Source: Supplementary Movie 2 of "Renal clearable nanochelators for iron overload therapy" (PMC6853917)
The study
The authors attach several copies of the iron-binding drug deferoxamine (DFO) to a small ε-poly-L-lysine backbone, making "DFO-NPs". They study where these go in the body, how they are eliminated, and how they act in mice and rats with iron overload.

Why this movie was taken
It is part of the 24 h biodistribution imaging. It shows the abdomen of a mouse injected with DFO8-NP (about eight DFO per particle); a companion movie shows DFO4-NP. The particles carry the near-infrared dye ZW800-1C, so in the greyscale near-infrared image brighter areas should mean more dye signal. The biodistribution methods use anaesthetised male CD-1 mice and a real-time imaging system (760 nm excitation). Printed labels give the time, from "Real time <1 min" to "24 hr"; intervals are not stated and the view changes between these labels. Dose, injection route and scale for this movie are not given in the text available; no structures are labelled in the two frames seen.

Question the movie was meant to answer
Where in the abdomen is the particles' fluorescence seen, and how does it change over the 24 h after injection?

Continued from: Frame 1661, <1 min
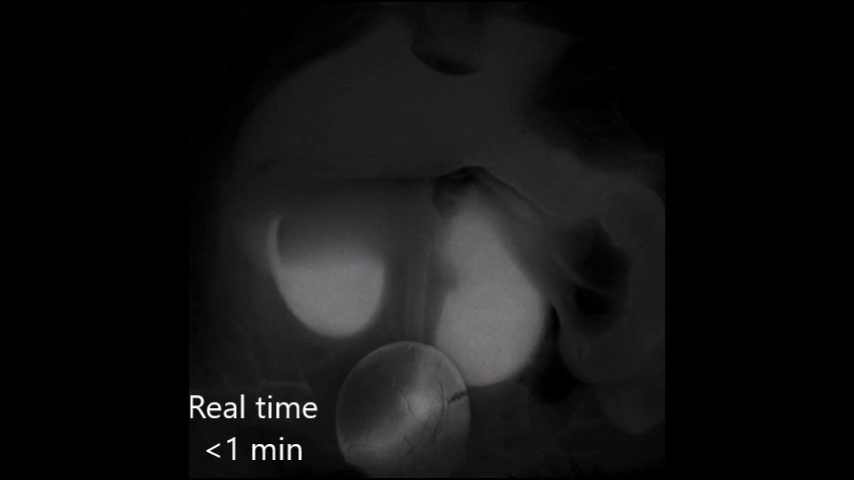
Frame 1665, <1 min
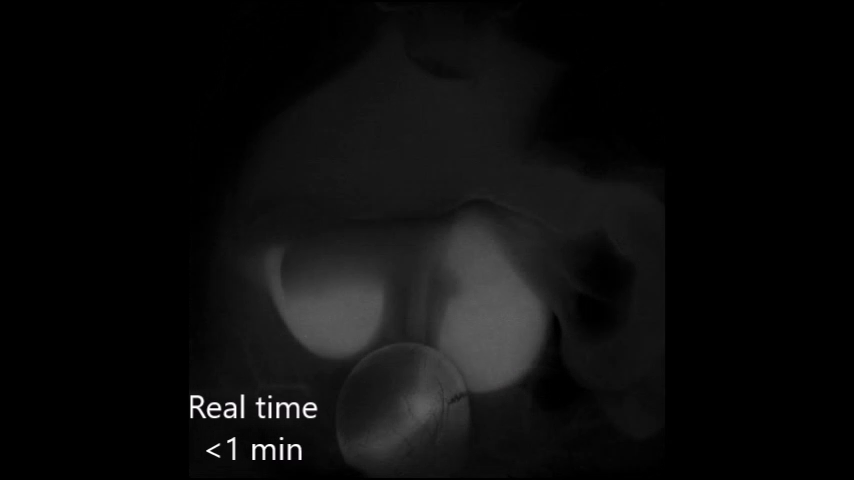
The mouse is caught in mid-breath, with its kidneys still holding most of the visible dye, so this interval shows mechanics rather than a new step in handling. The liver moves well tailward, as a descending diaphragm would push it, and closes the dark gap at the left kidney's headward end. The right kidney travels with it and the left kidney shifts much less, probably because the right one sits directly under the liver. Its outer crescent widens again, as expected of kidney showing past the liver's edge.

Both kidneys dim by about a quarter, but the liver, bowel and stationary dome lose about as much and the kidneys stay as far ahead of them. Filtered dye leaving the kidneys would not dim all these organs together, so focus, exposure or illumination is the likelier cause, as in earlier breaths; recovery is not yet visible.

The merged midline band remains faint, no bright renal pelvis or ureter appears, and the dome gains no signal, so urinary dye remains unproven.

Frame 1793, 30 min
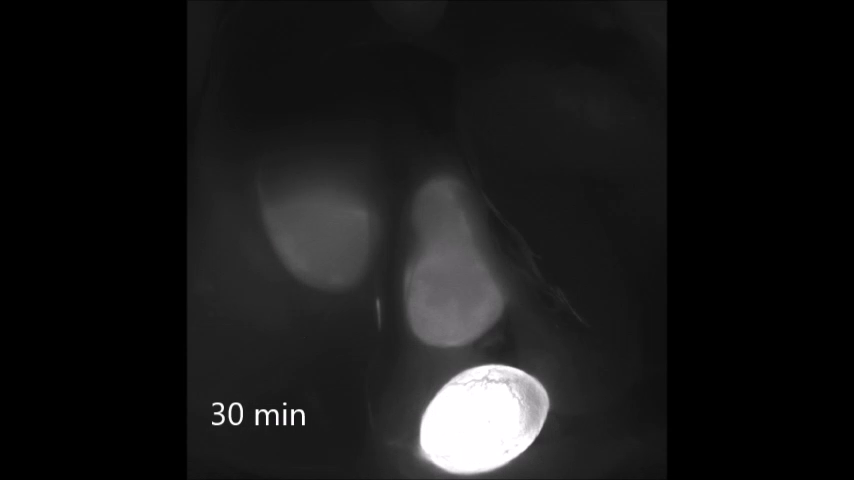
The mouse is now excreting the dye into urine. The last breaths of the first minute dim the kidneys only briefly, and the dome is unchanged. By 10 min one side of the dome shines intensely, and by 30 min most of it saturates the display, with wall vessels dark against the glow. The dye therefore lies in the lumen: this is the bladder, settling my earlier testis alternative. The uneven filling probably reflects dye-rich urine entering older, dye-free urine before they mix. Over that still-dim urine at 10 min the wall vessels are slightly brighter than their background, suggesting their blood still carries some dye, though scattered light from the bright pocket could contribute.

A short bright streak tailward of the right kidney lies at different levels at 10 and 30 min, as expected of separate urine boluses driven down the ureter by peristalsis.

The midline band is gone and the liver is near background while both kidneys still outshine it about fourfold, fitting plasma clearance, though display settings may have changed. The left kidney's outer zone outshines its centre, faintly at 10 min and clearly at 30 min, probably cortical tubules retaining dye. Whether the excreted dye is still on intact DFO8-NP, or carries iron, is not shown.

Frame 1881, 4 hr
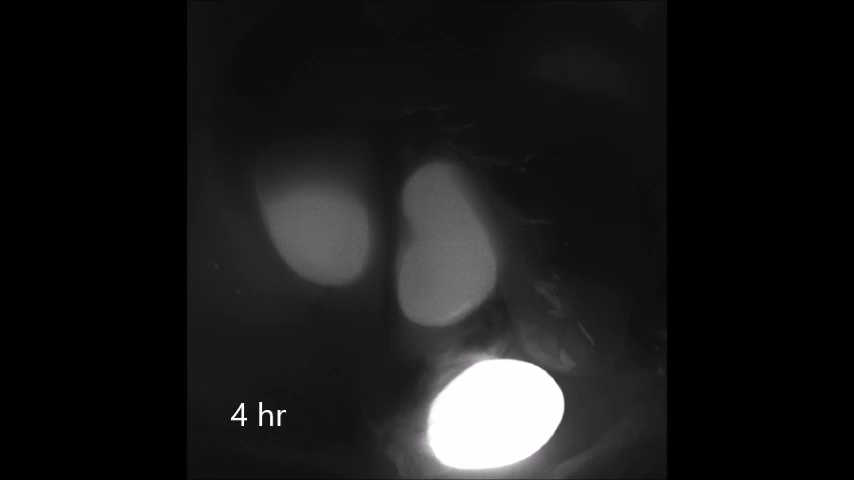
The mouse's blood is largely cleared of dye, and what remains visible is split between urine and kidney tissue. From 1 to 4 h the bladder saturates almost throughout, hiding nearly all its wall vessels, as expected once later urine mixes with or replaces the dye-poor pocket. Saturation prevents judging whether its dye load still rises. The streak in the ureter is absent at the later time points, consistent with less dye leaving the kidneys, though single views could miss a peristaltic bolus.

Both kidneys stay visible beside dark midline vessels, so the signal is probably dye held in tubule cells; in other work, proximal tubule cells take up aminoglycoside drugs and a labelled peptide through the receptor megalin [PMC5624973, PMC11026318]. They look brighter at 2 h than at 1 or 4 h, but changed exposure could explain that. Their evening glow weakens my cortical-rim reading, while the left kidney's clear bean shape supports the "unidentified lobe" being its upper half.

The liver stays dark, and the faint bowel wisps could be scattered bladder light or food autofluorescence, so biliary excretion is not shown.

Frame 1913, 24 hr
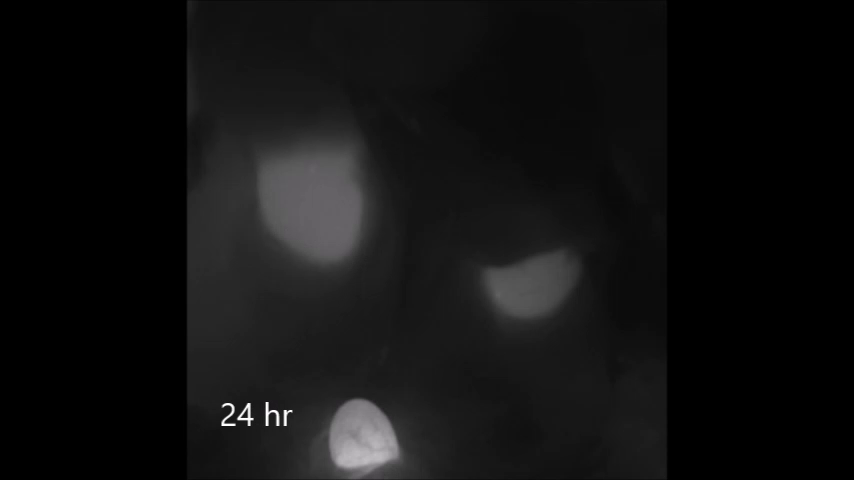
The mouse has emptied most of its dyed urine, leaving a persistent dye pool in the kidneys. By 24 h the bladder is far smaller and no longer saturates the display, and dark vessels or wall folds show against its glow again. Voiding between 4 and 24 h, with less dye entering the urine, explains this well. The remaining glow is probably residual or slowly excreted dye in urine, although the bladder wall could hold some.

The right kidney stays about as bright as at 4 h, while its surroundings and the midline remain dark. Circulating dye or transiting filtrate should not last this long, so uptake into proximal tubule cells is the likeliest explanation. The left kidney's rounded tailward pole looks dimmer, with a sharp dark edge cutting across it; bowel or another organ probably covers the rest.

The liver and bowel show no clear accumulation, favouring renal over biliary elimination. The changed layout suggests repositioning or another animal, and unknown exposure prevents measuring retention. Whether the retained dye marks intact DFO8-NP or fragments is unresolved.

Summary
The kidneys clear DFO8-NP's dye from blood into urine while retaining some of it. In the first minute, the vena cava carries the bolus toward the heart, then arterial branches, kidneys and bowel light up. The left renal vein returns dye, and probable portal inflow fills the liver's fine vessels to about half the kidneys' brightness. The liver then loses nearly half of that relative signal before the minute ends, while the kidneys and bowel hold theirs: the liver was probably carrying dyed blood, not trapping particles. The venous streams merge as the blood mixes. Breathing and exposure explain most brief dips.

By 10 min dye-rich urine has reached the bladder, and by 30 min most of it saturates. A streak tailward of the right kidney, at different levels at those times, is probably urine in a ureter. The midline and liver darken, fitting plasma clearance. From 1 to 4 h the bladder stays saturated and the kidneys remain visible. At 24 h the bladder is smaller and dimmer, as expected after voiding, while both kidneys still glow. Tubule-cell uptake probably explains that residue.

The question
The movie answers this clearly for location and partly for change over time. Fluorescence passes from vessels into kidneys, with weaker bowel and transient liver signal (first-minute frames), then appears in urine (10 and 30 min). The bladder dominates through 4 h; kidneys and a smaller bladder remain at 24 h. No clear late liver or bowel accumulation appears, favouring renal over biliary elimination. A later study of a related DFO-NP gave a diameter of 5.2 nm, below the renal threshold, and found signal only in kidney and bladder 14 days after injection [PMC9130884].

Amounts and rates cannot be measured: the bladder saturates, exposure is unknown, light penetration is limited, and the 24 h layout suggests repositioning or another animal. Nor does the dye show whether particles are intact or carrying iron. The companion DFO4-NP movie shows the same order, early liver decline and 24 h kidney glow, but separate display settings prevent ranking the two.

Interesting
First, both kidneys still glow at 24 h beside dark midline tissue. Proximal tubule cells may have endocytosed particles or dye-bearing fragments. Renal retention is likely, the cell type a guess. Kidney sections with megalin and lysosome markers, megalin-deficient mice, and chromatography of extracts would test uptake and integrity.

Second, at 10 min one side of the bladder is intensely bright while the rest is dim, suggesting new urine layering beside older urine before mixing. The DFO4-NP movie shows a similarly patchy bladder at 30 min, so I am fairly confident. Emptying the bladder before injection, or gently mixing its contents during imaging, should abolish the pattern.

Third, renal and hindquarter blood appear to run side by side in the midline, with dye-rich blood along the left. A dark line between two bands fills in within the first minute, which favours a dye-poor laminar stream over a fixed gap between vena cava and aorta; confidence is moderate. Doppler ultrasound and a dye restricted to blood, injected separately into tail and renal veins, would distinguish them.

